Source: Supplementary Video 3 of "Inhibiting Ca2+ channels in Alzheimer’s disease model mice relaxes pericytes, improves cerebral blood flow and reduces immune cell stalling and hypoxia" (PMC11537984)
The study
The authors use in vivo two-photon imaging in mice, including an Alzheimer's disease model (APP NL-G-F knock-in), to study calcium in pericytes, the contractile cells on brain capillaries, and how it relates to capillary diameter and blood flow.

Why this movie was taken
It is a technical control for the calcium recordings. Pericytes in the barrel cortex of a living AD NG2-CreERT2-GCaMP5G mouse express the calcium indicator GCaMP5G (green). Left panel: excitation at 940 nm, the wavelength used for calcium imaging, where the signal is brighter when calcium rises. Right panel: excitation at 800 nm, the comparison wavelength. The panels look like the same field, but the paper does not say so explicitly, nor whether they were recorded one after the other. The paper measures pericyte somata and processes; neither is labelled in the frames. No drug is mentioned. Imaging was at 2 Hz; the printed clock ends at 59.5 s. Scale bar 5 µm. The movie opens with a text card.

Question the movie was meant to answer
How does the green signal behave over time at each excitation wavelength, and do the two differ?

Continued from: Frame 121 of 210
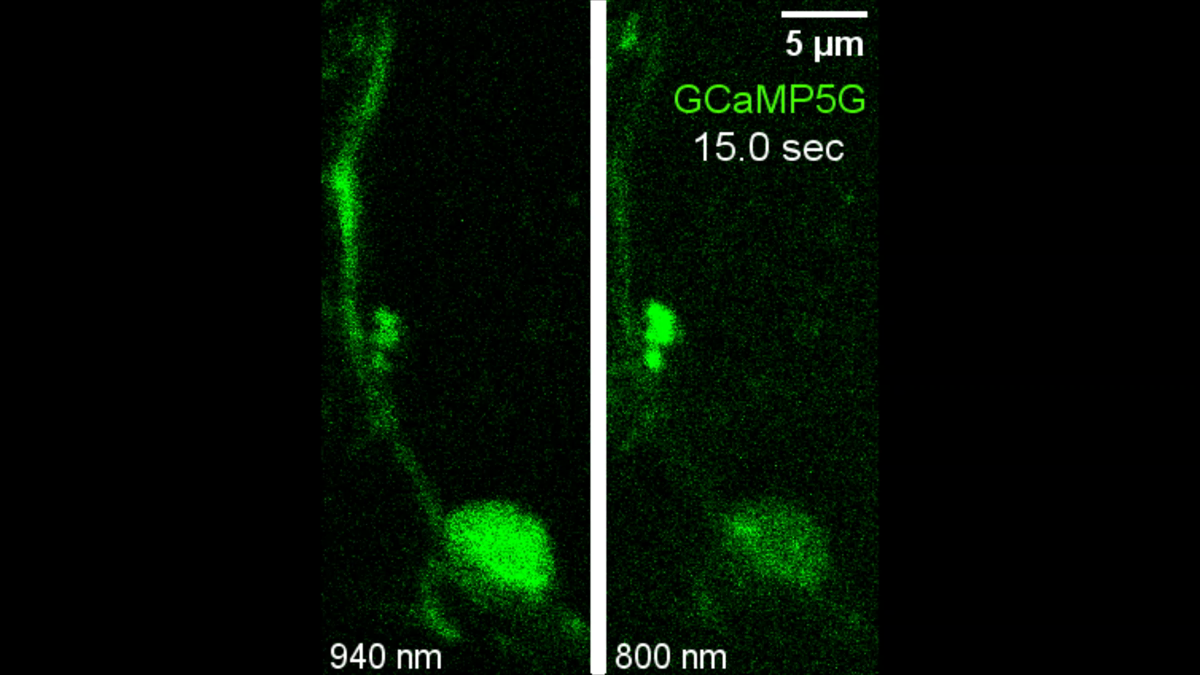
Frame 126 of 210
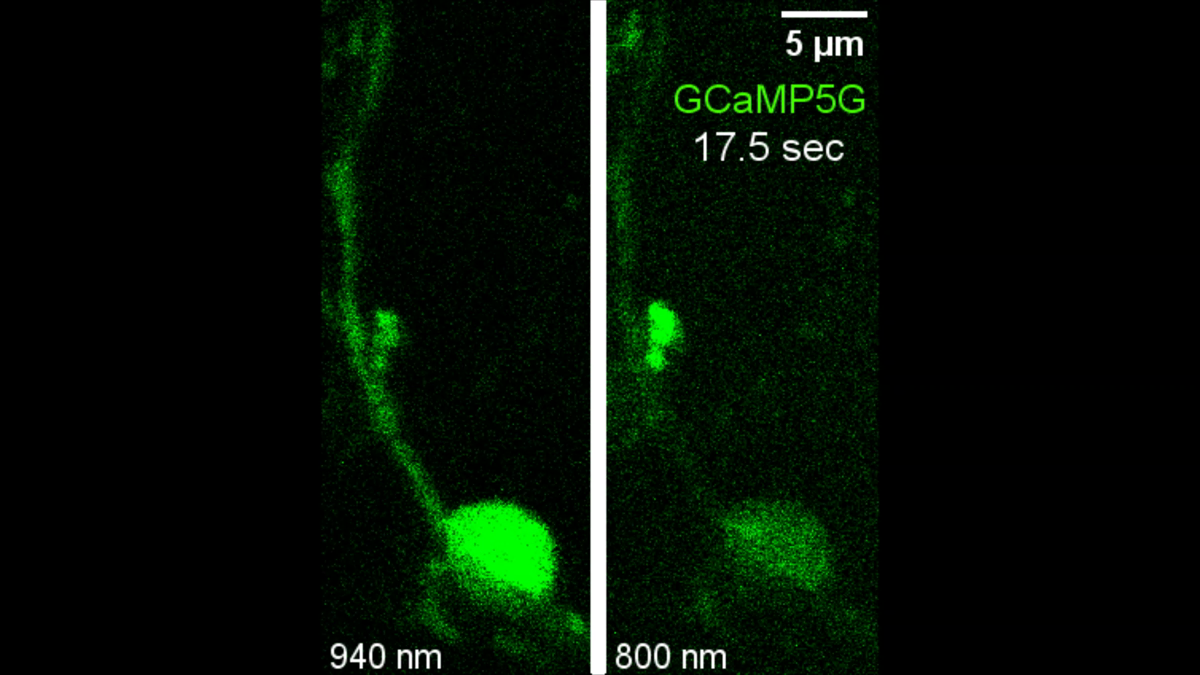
The pericyte's calcium rise shifts from the outer process toward the soma. At 940 nm, GCaMP5G is bright around the bend at 15.0 s. By 15.5 s the stretch beside the compact body lights up, then fades by 16.5 s along with the bend. The soma recovers in two steps, one at 15.5 s together with the process flash and one at 17.0-17.5 s, when the process next to it also brightens.

The first part of this order could reflect store release spreading inward at very roughly 10-20 µm/s. However, the soma rises in the same sample as the middle process, before the stretch between them has clearly brightened, so separate local events are at least as likely. The second step, shared by the soma and its adjoining process, looks more like one compartment acting together.

The soma's recovery shows that its earlier fall was reversible, which argues against bleaching. At 800 nm the soma shows no matching climb and the process no matching flash, strengthening the case for weak calcium sensitivity.

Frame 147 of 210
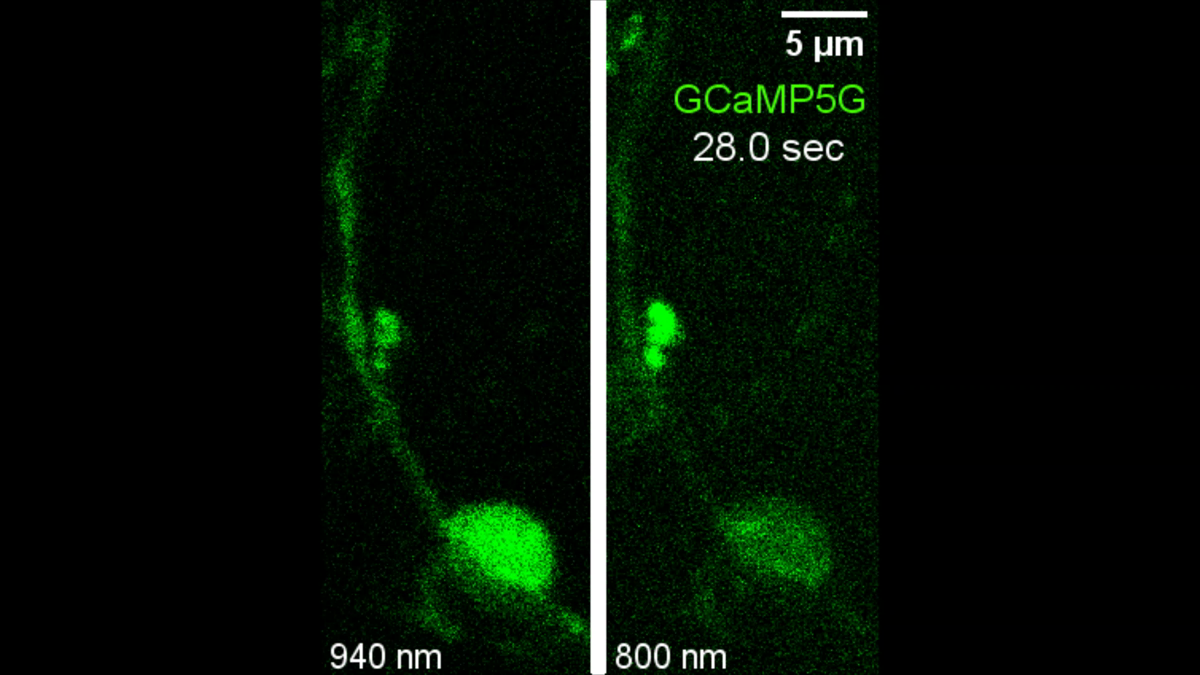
The pericyte keeps producing brief calcium rises in its process while its soma swings more slowly. At 940 nm, GCaMP5G brightens at 19.0 s from the soma to the compact body and fades by 21.0 s. The stretch next to the soma rises modestly at 22.0 s. A stronger event follows: the process just below the compact body brightens by 24.5 s, the stretch from that body to the soma peaks at 25.0 s, and the bend is brightest at 26.0 s, having also flickered at 24.0 s. Much of this order runs outward, opposite to the shift near 15 s, so direction is not fixed. Several sites releasing or admitting calcium on their own now seem likelier than a single wave.

The soma dips to about 20.5 s, refills by 24.0 s, then falls clearly by 28.0 s as the process also dims, probably because calcium removal again exceeds supply. Repeated falls with full recovery make bleaching a poor explanation, and the compact body shows no comparable drop.

At 800 nm neither the process rises nor the soma's swings have a counterpart, though the faint process there remains a weak test.

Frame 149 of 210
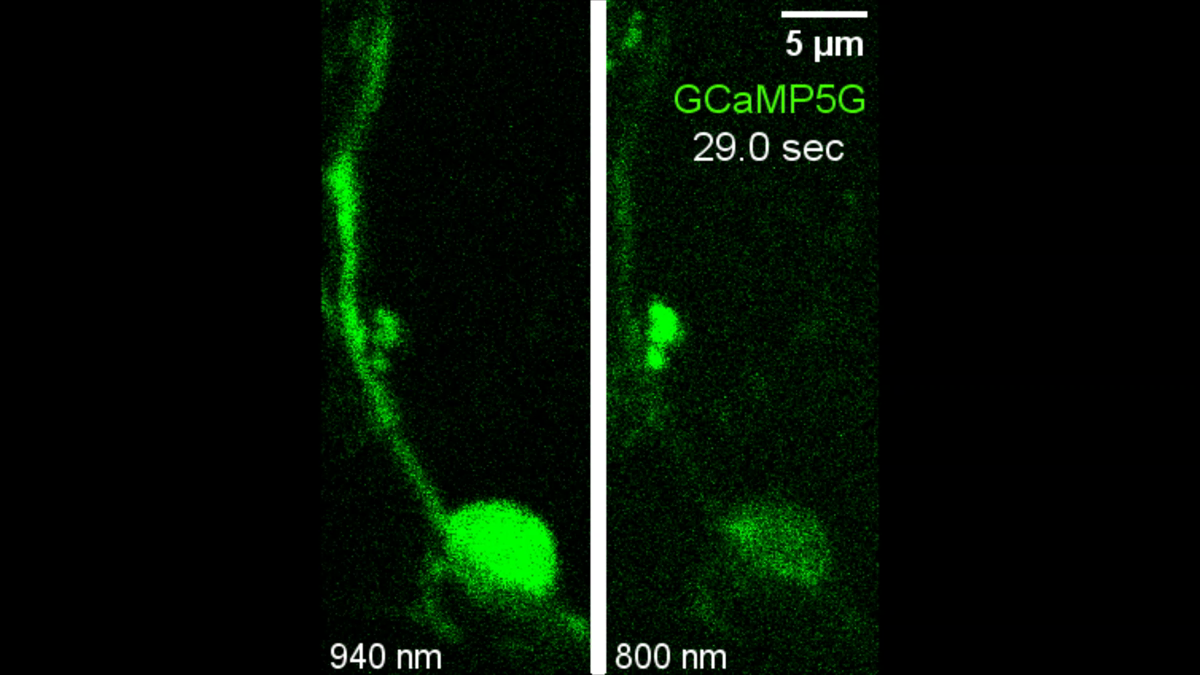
The pericyte now raises calcium almost throughout the visible cell, reversing the fall that ended at 28.0 s. At 940 nm, GCaMP5G brightens first along the mid-process beside the compact body, by 28.5 s, while the soma has not changed. By 29.0 s the bend is brightest, the far end and the stretch next to the soma have also risen, and the soma is climbing back toward saturation.

This order fits calcium release starting mid-process and spreading both ways, at about 20 µm/s to the bend and soma and 30 µm/s or more to the far end. A depolarisation opening calcium channels along the whole cell, with local differences in delay, is the alternative. In slices, transients in mid-capillary pericytes are largely independent of voltage-gated channels (PMC10164186), which would favour release if this is such a cell. Either would link the soma and process, so independent sites cannot explain every event.

The compact body does not brighten, arguing against a general intensity gain or a focus shift. At 800 nm soma and process both stay flat while their 940 nm signals jump, again as expected for weak calcium sensitivity.

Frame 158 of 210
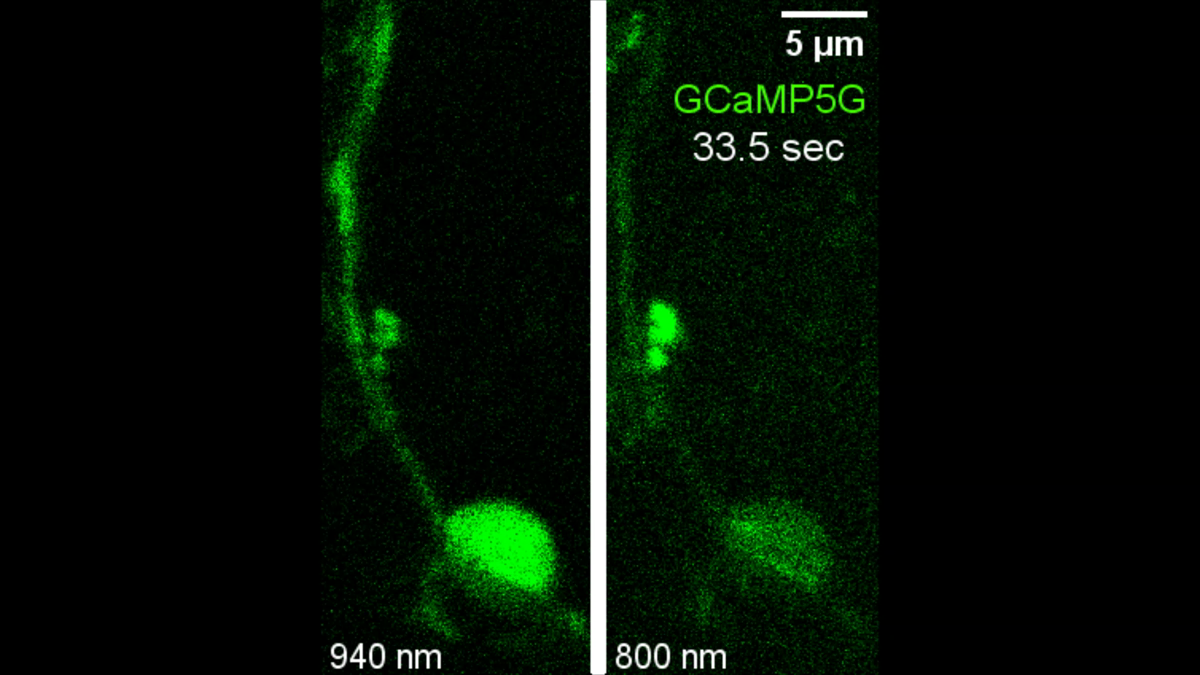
The pericyte clears calcium from its process within a second or two of the near cell-wide rise, while the soma stays high for longer. At 940 nm, GCaMP5G has faded along the mid-process by 30.0 s and at the bend by 30.5 s, with the far end slowest. A thin process has more membrane for its volume, so pumps can probably empty it faster. The soma peaks about half a second after the process, stays close to its plateau until 32.5 s, then falls distinctly by 33.5 s, its unsaturated rim losing over a third of its signal. Sustained somatic entry or release may have held it up until then.

The bend brightens again briefly at 31.0 s, and the bend and far end together at 33.5 s, where the far end reaches about the level of the cell-wide rise. This outer rise coincides with the soma's fall and with a dim stretch beside the soma. Even after a shared rise, the regions therefore diverge, which fits local control better than bleaching.

The compact body does not fade with the process. At 800 nm neither soma nor process follows these changes, again consistent with weak calcium sensitivity.

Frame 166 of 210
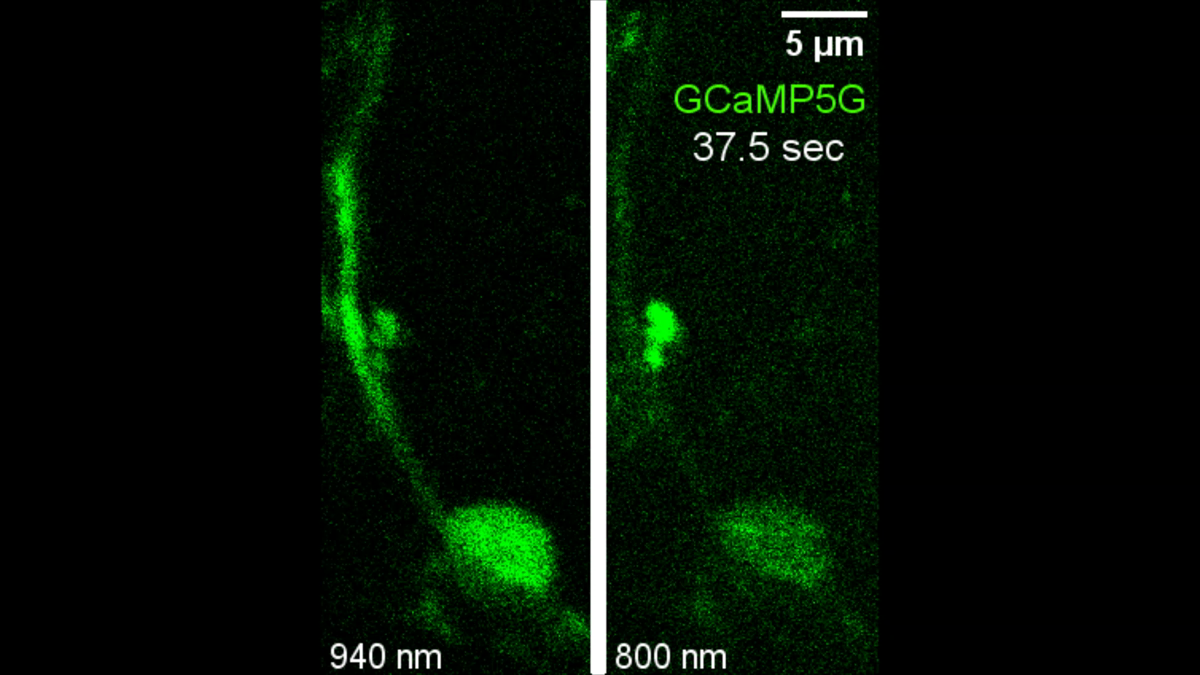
The pericyte now starts a calcium rise confined to its bend and middle process while calcium in its soma falls. At 940 nm, GCaMP5G fades from the bend and far end by 35.5 s, ending the outer-process rise, as the stretch toward the soma flickers briefly. By 37.0 s the process from the bend to the compact body brightens. At 37.5 s this roughly 15 µm length has about doubled, reaching just past that body, while the far end stays dim. The soma slips to a lower level by 34.5 s and is dimmest at 37.5 s, with almost no saturated area left.

A rise that leaves the far end unchanged and the soma still falling is hard to explain by depolarisation of the whole cell. Local store release or a cluster of open channels is likelier, with pumps and slow diffusion limiting its spread. Different regions of this process can therefore probably act alone, although the rise at 29 s was shared.

At 800 nm the process shows no matching flash and the soma neither dims nor blurs, so a focus shift does not explain the somatic fall at 940 nm.

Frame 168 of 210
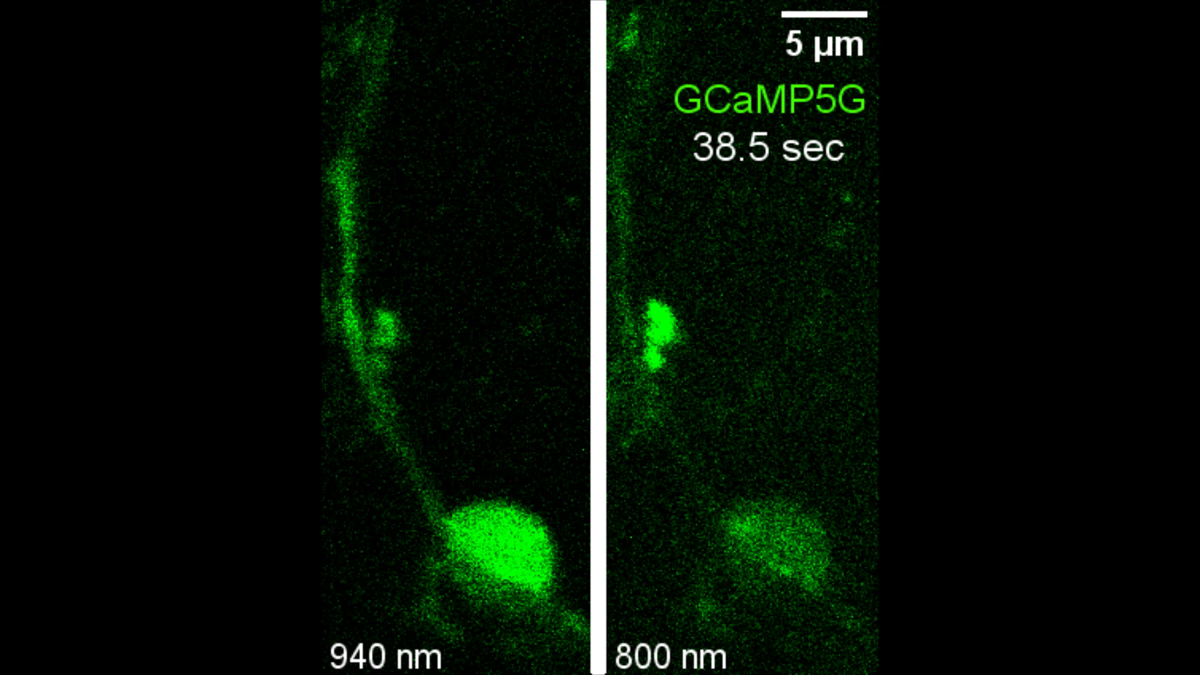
The pericyte ends the calcium rise in its bend and middle process while its soma begins to refill. At 940 nm, GCaMP5G fades beside the compact body and at the bend by 38.0 s and further by 38.5 s, as pumps probably overtake a brief local release or entry. The soma instead climbs through both samples, though it is still well short of its earlier plateau.

The soma follows the process peak by about 0.5-1 s, so the process may have triggered it. Yet no bright front crosses the stretch between them, free diffusion of buffered calcium over about 12 µm would probably be too slow, and earlier process peaks at 5.5, 12.0 and 25.0 s were followed by a falling soma. An independent somatic event therefore fits better, with electrical spread opening somatic channels as the alternative.

Opposite changes argue against bleaching or a laser power change, and the compact body stays nearly steady. At 800 nm the soma shows no comparable climb and the process no matching fade. A brighter patch in the soma at its process-facing edge is present throughout at 800 nm, so it is a fixed feature and not part of this event.

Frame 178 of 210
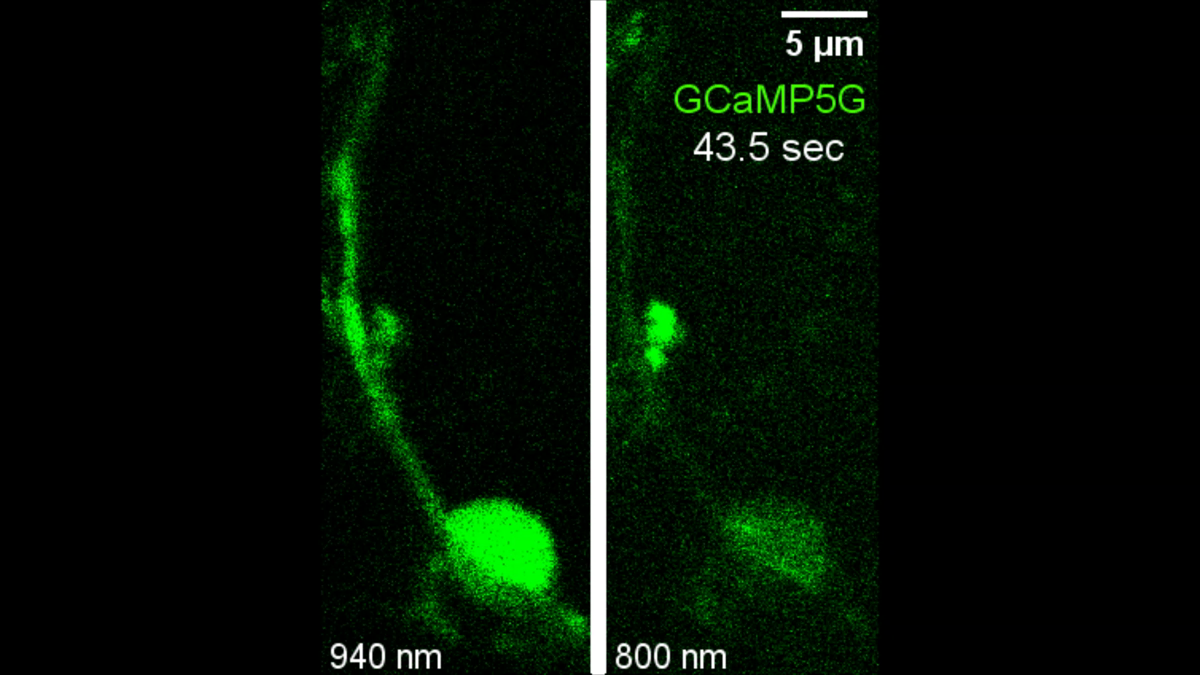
The pericyte completes one brief calcium rise and then builds a longer one, again in its process before its soma. At 940 nm, GCaMP5G more than doubles between the compact body and the soma at 39.0 s, with the bend also brighter and the soma still refilling, then all fade by 41.0 s. By 41.5-42.0 s the process beside the compact body lights up again, while the soma is near a minimum. The soma climbs from 42.5 s and is high by 43.5 s, as are the process next to it and a second process on its far side.

The mid-process also led the soma near 28.5 and 37.5 s, so it may be a preferred starting site, perhaps rich in release or entry channels. But the soma fell after the process peaks at 12.0 and 25.0 s, and the lead varies from about half a second to well over a second. A signal passed along the process is therefore only one possibility; a soma with its own rhythm, shared with its two adjoining processes, fits as well.

The compact body stays nearly steady. At 800 nm the soma and process stay within their noise throughout.

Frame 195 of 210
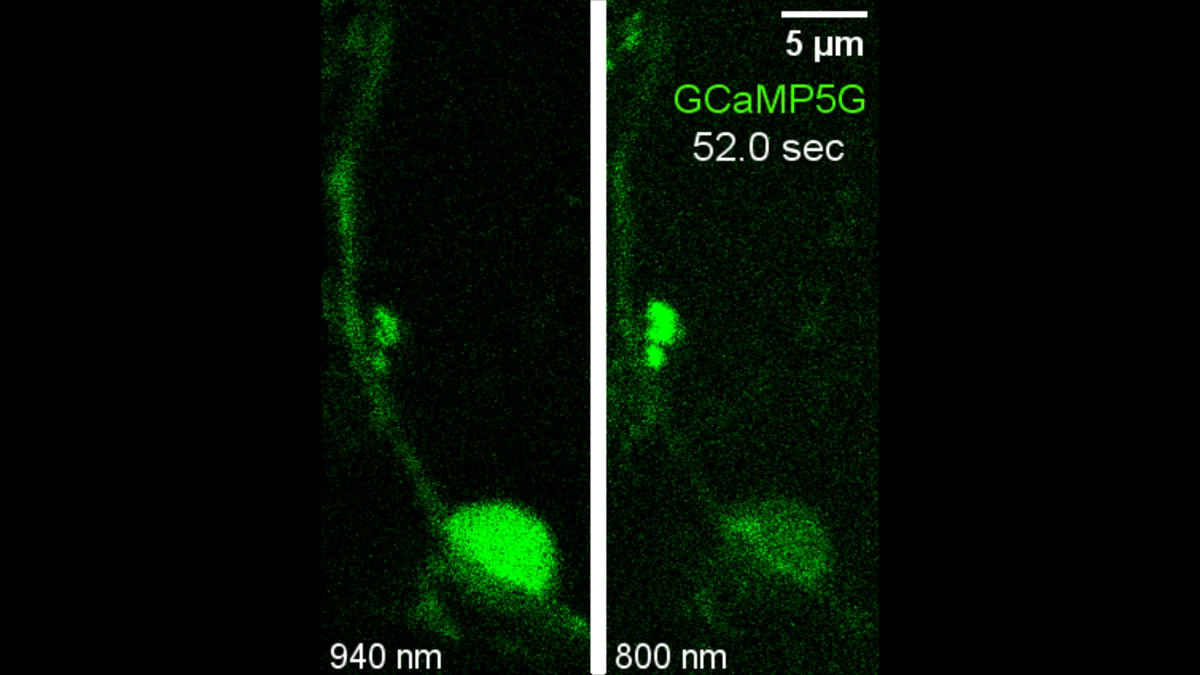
The pericyte holds calcium raised in its middle process for several seconds, then clears it. At 940 nm, GCaMP5G remains bright beside the compact body from 43.5 to about 48.5 s, fades by 49.5 s and is near its lowest level by 52.0 s. That outlasts the earlier one- to two-second transients, probably because entry or repeated store release kept pace with the pumps. Shallow dips in the plateau, and extra flashes at the bend at 44.0, 45.5-46.0 and 48.5 s and next to the soma at 47.0 s, make several merged events likely.

The soma moves differently: it falls well below its plateau by 45.5 s, as the process and bend peak, refills by 48.5 s and then declines slowly. The compact body barely changes, arguing against a general intensity loss.

At 800 nm the process does not change as its 940 nm signal collapses, and the soma ignores both the fall and the refill. The soma there is about a tenth dimmer than in the first ten seconds, while the compact body is not. So slow a fade fits gradual bleaching or slight focus drift, not calcium.

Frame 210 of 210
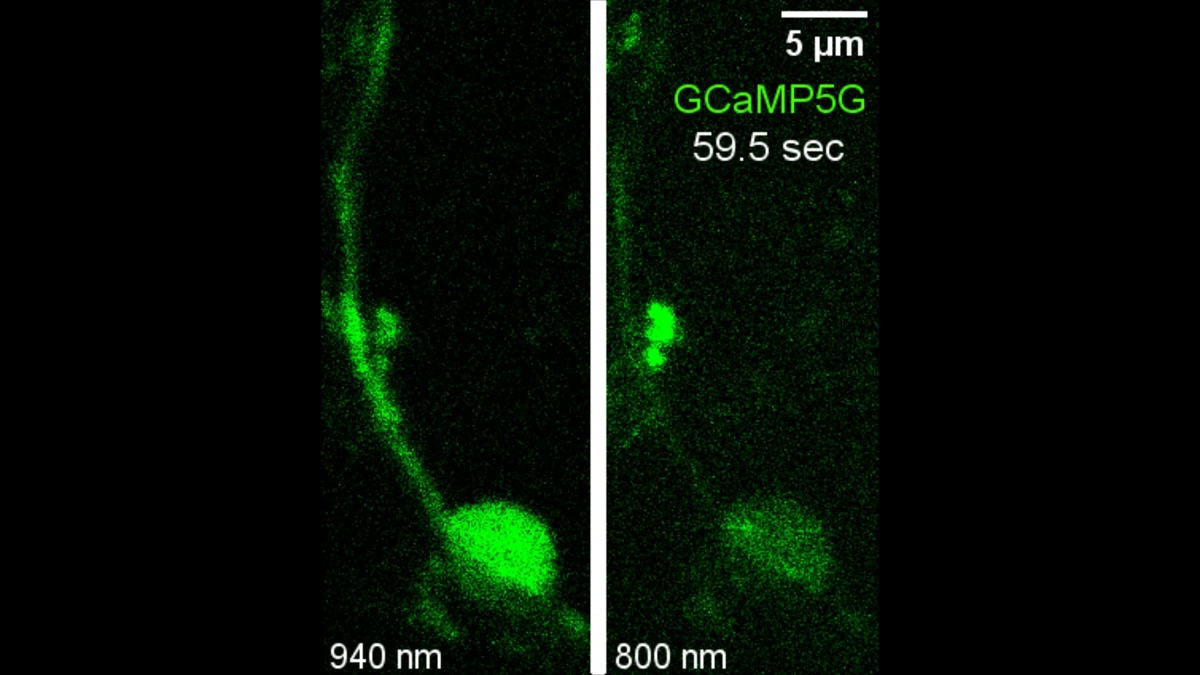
The pericyte ends the recording still signalling in separate places. At 940 nm, GCaMP5G rises modestly beside the compact body at 53.0 s, doubles between that body and the soma at 53.5 s, brightens at the bend at 55.0-55.5 s and again beside the body at 56.0 s. The far end flashes at 59.0 s, and at 59.5 s the stretch from the compact body to the soma is bright. Process signalling of this strength after a minute shows that neither bleaching nor store exhaustion has silenced it.

The soma peaks at 54.0 s with its adjoining process and again near 58.0-58.5 s without a process flash, then falls as the process peaks at 59.5 s. It keeps its own rhythm, most closely shared with the process stretch beside it.

At 800 nm the process shows no flash and the soma stays dim, with only a slow fade. Across the recording, the soma's 800 nm brightness is the same when its 940 nm signal is high or low, which supports weak calcium sensitivity there at most. Low brightness, unconfirmed simultaneity and a single cell mean slight sensitivity cannot be excluded. Effects on capillary diameter are not visible.

